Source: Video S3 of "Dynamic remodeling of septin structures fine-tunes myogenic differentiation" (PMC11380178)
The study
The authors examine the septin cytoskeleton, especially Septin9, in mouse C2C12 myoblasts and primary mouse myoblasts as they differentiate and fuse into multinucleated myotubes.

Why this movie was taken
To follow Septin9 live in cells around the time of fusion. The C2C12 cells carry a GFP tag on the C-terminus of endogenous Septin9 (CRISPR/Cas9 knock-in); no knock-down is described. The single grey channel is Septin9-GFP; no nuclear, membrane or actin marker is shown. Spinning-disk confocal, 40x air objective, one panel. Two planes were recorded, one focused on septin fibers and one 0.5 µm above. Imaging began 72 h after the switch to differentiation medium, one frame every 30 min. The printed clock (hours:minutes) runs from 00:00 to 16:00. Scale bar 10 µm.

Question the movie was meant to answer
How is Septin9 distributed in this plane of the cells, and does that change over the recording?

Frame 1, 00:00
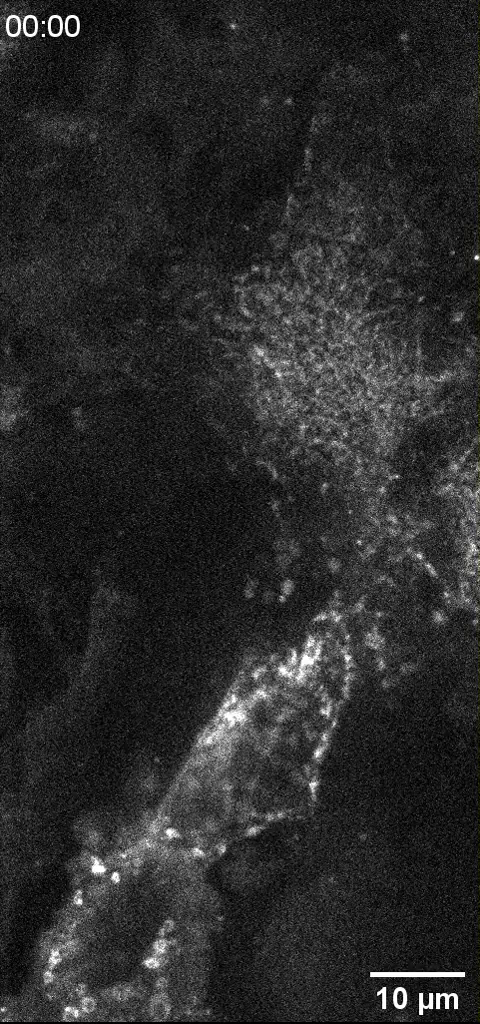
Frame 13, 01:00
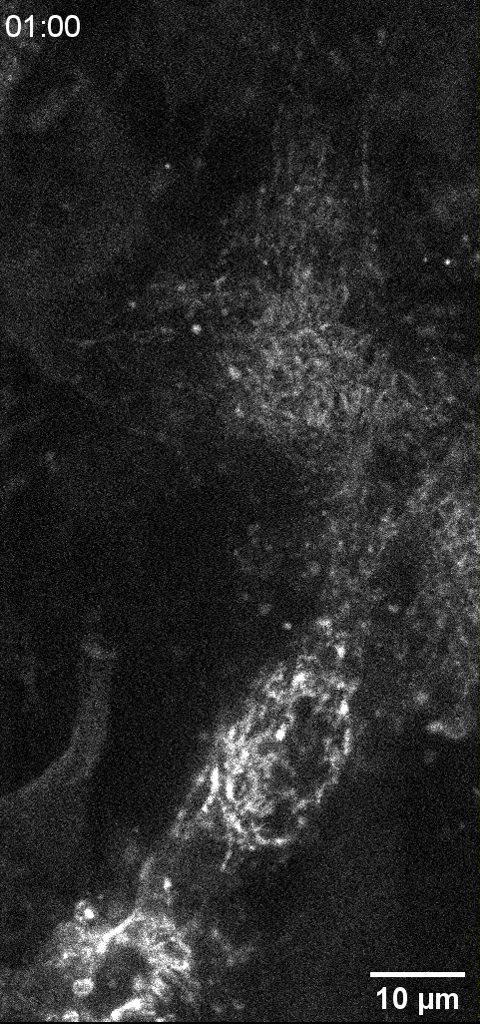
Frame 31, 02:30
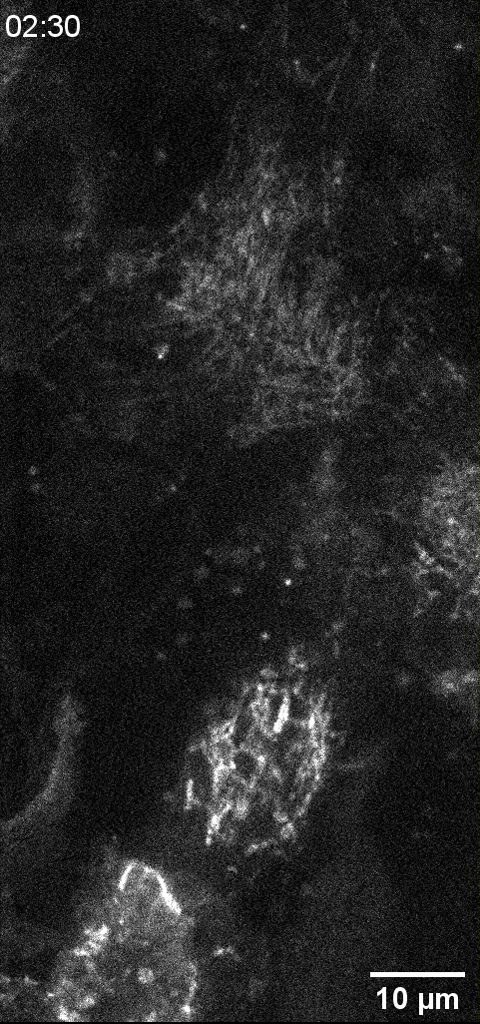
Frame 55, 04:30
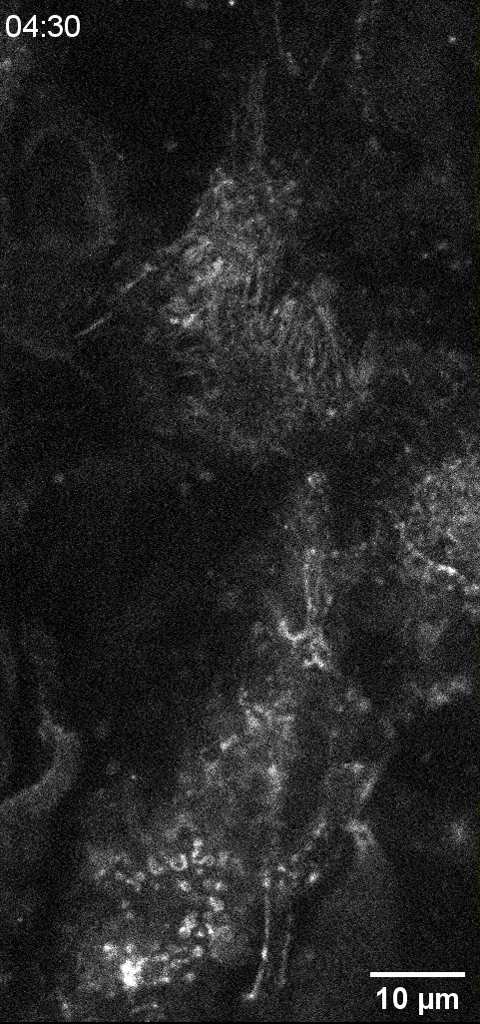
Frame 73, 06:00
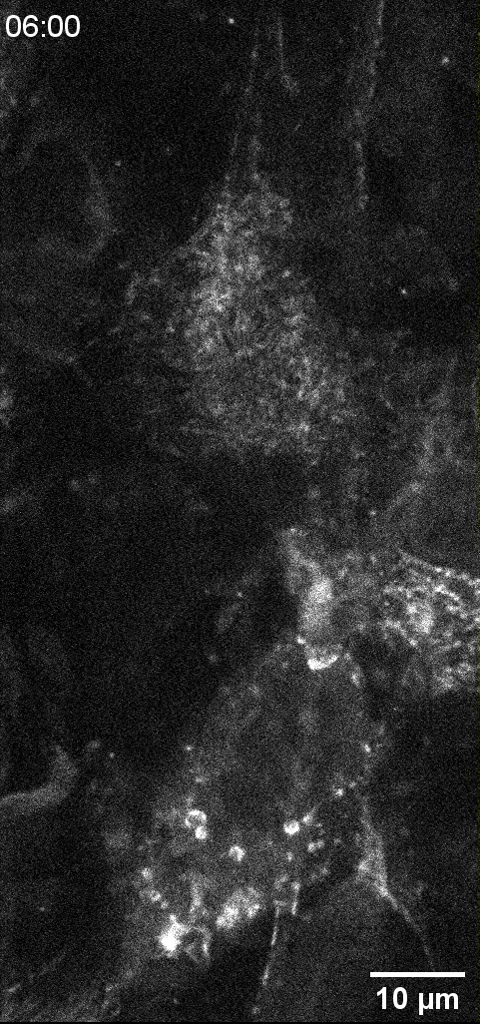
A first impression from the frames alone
A septin arc at the future fusion front assembles, vanishes, returns and is lost as the boundary disappears. Seen: a thick continuous Septin9 arc caps this end at 02:30, is absent at 03:00, returns weaker on a broad smooth dome at 03:30, and is gone at 04:00 together with the dome and the gap between the cells. Earlier measurements in the notes: diffuse signal falls by more than half in the dome and roughly doubles in the partner. Inference: the receiving or invading cortex may be reinforced in pulses, and final removal of the septin cortex may permit or follow membrane merger. The background names no such cortical pulse. The 30 min sampling could hide more cycles, and one cell sliding over the other is not excluded.

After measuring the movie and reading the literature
Septin edge arc persists before two cells merge
In the one pair of muscle cells filmed, a bright septin band on one cell's front that seems to blink off in this movie is still present at that moment in the parallel movie of a second plane, and is no longer seen in either plane once the boundary between the cells has gone.

Several tests this finding needs cannot be run: there is no membrane or content marker, no full z-stack, no faster imaging and no second fusion event. Everything below concerns one cell pair and four images.

Two muscle precursor cells lie end to end. The lower is the cell the authors call invading; the upper, receiving cell has a field of septin filaments. The first reader saw a Septin9 arc on the invading front come, go, return and vanish as the boundary was lost, and proposed pulses of cortical reinforcement.

In the middle plane the description is right: arc at 02:30, ribbed haze at 03:00, arc at 03:30, none visible at 04:00. The file holds only 33 real images, so the 'pulse' is one image without an arc.

The companion movie shows the same event in a second plane. There the arc is present at 3 of 3 time points, including 03:00. Over 25 choices of dome centre, the number of edge sectors with a clear peak is 7, 6 and 4 in the basal plane and 6, 1 and 5 in the middle plane. The cap was therefore not absent at 03:00, and a whole-cap pulse is not supported.

Why the middle plane loses it is inferred. Control regions show no stage shift at 03:00, so the change belongs to the cell: a change of shape or tilt is most likely, but a local rearrangement at that height is not excluded. The basal arc also shortens.

The end of the sequence is weaker than it looks. No arc is seen in either plane at 04:00, but the score is fooled there by bright rings in the middle plane (7 of 10), so that loss rests on eye, and the basal plane changed focus or content at 03:30-04:00. Diffuse signal in the former dome falls by a third, then a half. The partner brightens at most basal points, but little at several middle-plane points, and does not double. Later the filament fields lie in one outline. Fusion is the likely reading; cause and order are untested.

Curved edge signals appear at three other places, uncounted against all contacts.

The source paper already marks Septin9 at this leading edge in Figure 5A, whose labels seem 30 min earlier than the movie clock by eye. It reports no apparent fusion defect on Septin9 loss, which argues against a required role. Figures 4 and S7 add no fusion front. What is left as new is small: one cap that lasts to the last frame before the boundary disappears.

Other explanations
1. Whole-cap pulses before fusion (first reader). For: on-off-on in the middle plane (scores 6, 1, 5). Against: no off state in the basal plane (7, 6, 4). About 5%; cycles shorter than 30 min untested.
2. Local rearrangement of only the upper part of the cap at 03:00. For: ribs in the dome and no stage shift. Against: no direct evidence of disassembly. About 35%.
3. Gradual thinning before merger. For: basal arc 107, 75, 38 px, scores 7, 6, 4. Against: strong middle-plane arc at 03:30, and the basal plane itself shifted at 03:30. About 25%; compatible with the others.
4. Loss of the arc permits fusion, or fusion removes the arc. Both fall in one 30 min gap; cannot tell.
5. Sliding or retraction instead of fusion at 04:00. For: no membrane marker, partner hardly brightens at several middle-plane points, basal focus change. Against: later shared outline. About 25%.
6. A general edge septin, not specific to fusion. For: curved edge signals at three other places (a check at 01:30; a check at 04:30-06:00; a check at 07:00-07:30). Against: no denominator; contacts were not scored for fusion, so frequency is unknown. About 50%; compatible with the best explanation.

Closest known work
Nearest, opened in passages and figures: PMC11380178 (the source). Same: Septin9 at the leading edge of this invading cell, both planes, then fusion. Left as new: the arc is present at 3 of 3 basal time points and not seen at 04:00, in one cell pair.
PMC10378681 (passages opened): Septin7 rearranges in migrating myogenic cells; no fusion-front arc in the passages read.
PMC9355566 (passages opened): Septin7 knock-down leaves negligible C2C12 fusion; no live contact cortex in the passages read. The source reports no apparent fusion defect on Septin9 loss, which counts against a required role for this cap.
PMC10557721 (passages opened): septins and T cell actomyosin cortex; no fusion.
Abstracts only: PMC10281262, PMC6345803 (septin curvature sensitivity); PMC7613732 (tension before C2C12 fusion).
Searches 18, 19, 24 showed only the source on septins at myoblast fusion.

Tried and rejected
First polar script crashed on a bad dome centre; rerun with corrected centres and then over 25 centres. The score fails as a test of arc loss in the middle plane at 04:00 (false score of 7), so it is not used for that. Stage shift of the middle plane at 03:00 or 04:00: not supported by controls. My earlier suspicion of a middle-plane focus change at 04:00, from whole-image values, is withdrawn; a basal change at 03:30-04:00 remains. Hand-placed cytoplasm boxes were contaminated by fibers and supplemented by a percentile map. A contact sheet of all 33 time points in both planes was viewed, but arcs were not scored for every contact.

